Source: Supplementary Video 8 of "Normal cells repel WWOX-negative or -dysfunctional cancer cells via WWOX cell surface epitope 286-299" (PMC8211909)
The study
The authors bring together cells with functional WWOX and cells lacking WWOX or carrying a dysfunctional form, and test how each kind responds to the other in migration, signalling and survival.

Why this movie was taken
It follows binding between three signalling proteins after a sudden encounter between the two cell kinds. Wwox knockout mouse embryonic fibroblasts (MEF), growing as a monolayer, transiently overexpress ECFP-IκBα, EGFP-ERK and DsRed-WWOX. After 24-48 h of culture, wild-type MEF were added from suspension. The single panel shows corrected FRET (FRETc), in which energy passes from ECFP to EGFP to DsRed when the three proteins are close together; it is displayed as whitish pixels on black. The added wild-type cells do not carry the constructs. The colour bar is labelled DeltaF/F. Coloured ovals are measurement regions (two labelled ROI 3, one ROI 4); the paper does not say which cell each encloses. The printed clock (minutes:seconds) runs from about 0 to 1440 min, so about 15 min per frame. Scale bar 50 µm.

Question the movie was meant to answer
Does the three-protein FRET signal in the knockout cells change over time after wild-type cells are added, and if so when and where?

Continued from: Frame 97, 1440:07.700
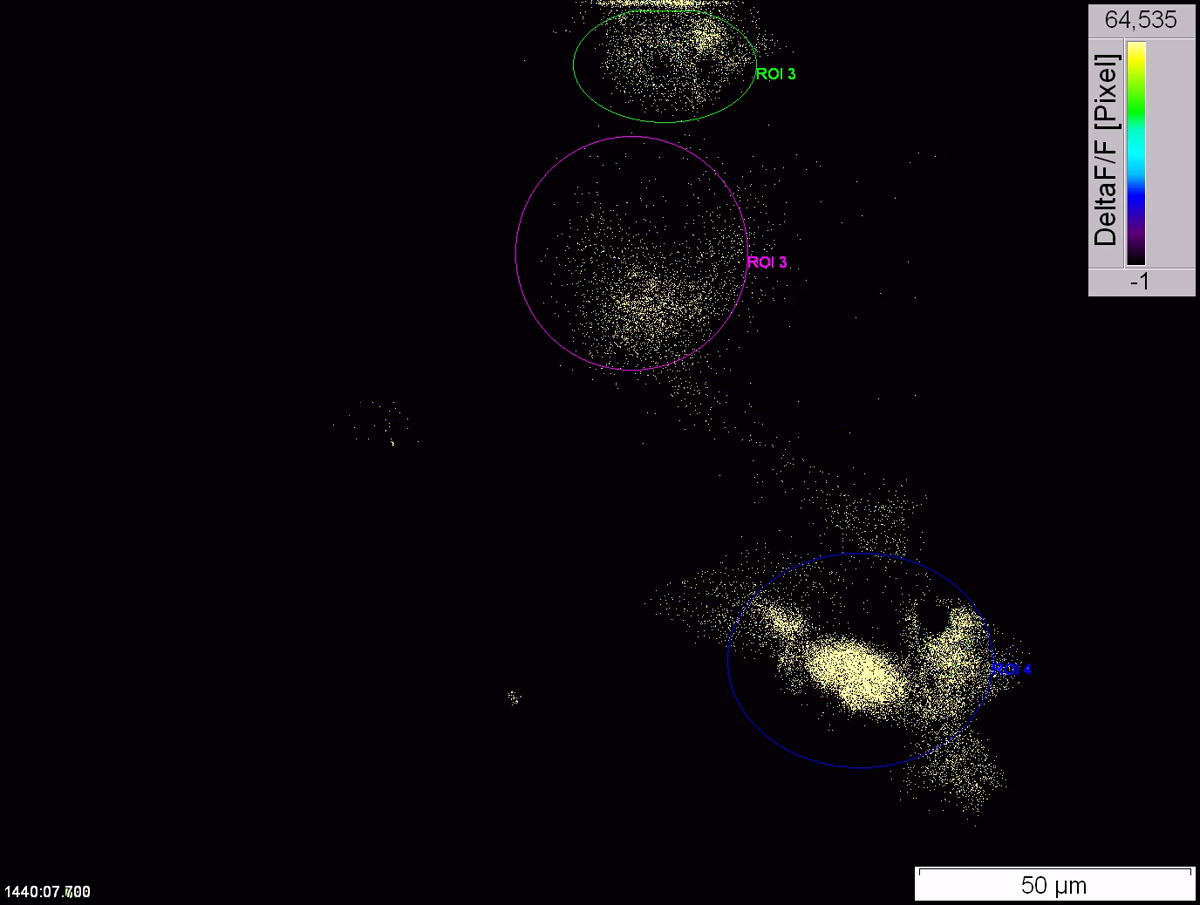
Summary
IκBα restrains NF-κB, ERK relays growth-factor signals, and WWOX can bind both in other work (PMC5864757). FRETc rises when the three tagged proteins come within nanometres of each other in transfected knockout cells, so the movie follows their association, though protein amount and cell thickness also affect it. Transmitted light of the same field (Video 9) shows which cells carry the signal.

Association starts sparse. The cell in the larger ROI 3 flattens within 30 minutes, and its FRETc rises until about 525 minutes, so thickening does not explain that rise. At 435-450 minutes a rounded cell is drawn about 17 µm into ROI 4 and becomes dense; by 690 its elongated neighbour contracts and forms a second strong body. The right-hand cell usually leads until about 1050 minutes, they are nearly equal at 1095, and the left-hand one leads from 1110. From 1365 a strand stretches from it to another cell. Signal near the smaller ROI 3 follows a clump of cells at the field edge.

Repeated dips are shared by all cells without loss of focus in transmitted light, and the same domains return. They probably reflect detection, with complexes persisting.

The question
The movie answers this partly. The FRET signal does change: it is sparse at 0 minutes, strong in ROI 4 at 840 and strongest there at 1440. The larger ROI 3 rises earlier and more modestly, and the smaller ROI 3 intermittently. The frames at 1005 and 1305 minutes show that the increase is neither steady nor equal between cells. Onset is uncertain: FRETc appears everywhere at 45 minutes, but so it does in the reciprocal recording of transfected wild-type cells (Video 10), so that step is probably detection. FRETc there never becomes as dense as in ROI 4, which fits a stronger response in knockout cells. The cause is not established. A probable wild-type cell meets a transfected fibroblast by 45 minutes without a sustained rise in the next hour or two, there is no recording without added cells, and contraction or continued expression could raise FRETc.

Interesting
First, the strongest FRETc lies in contracted, granular cells, one rounded and blebbed as dying cells are (450 and 840 minutes), although the complex is proposed to signal survival. Other granular cells lack signal, so autofluorescence alone is unlikely. I am confident of the shapes but not of death; a viability dye and donor-only cells would test this.

Second, in the left-hand ROI 4 cell at 690 minutes FRETc lies beside a narrow nucleus-like outline, so the complexes look mainly cytoplasmic. By 1440 an oval of about 19 by 10 µm is filled and no nucleus is distinct. I am moderately confident; a nuclear dye with confocal sections would show whether complexes later enter the nucleus.

Third, in the larger ROI 3 the domain moves about 16 µm within the spread cell between 180 and 1440 minutes, toward the side where a flat neighbour touches it by 840. Its organelle-rich centre may be repositioning, perhaps as it polarises. The shift is secure but its cause is not. Golgi and membrane markers, with and without added cells, would help.

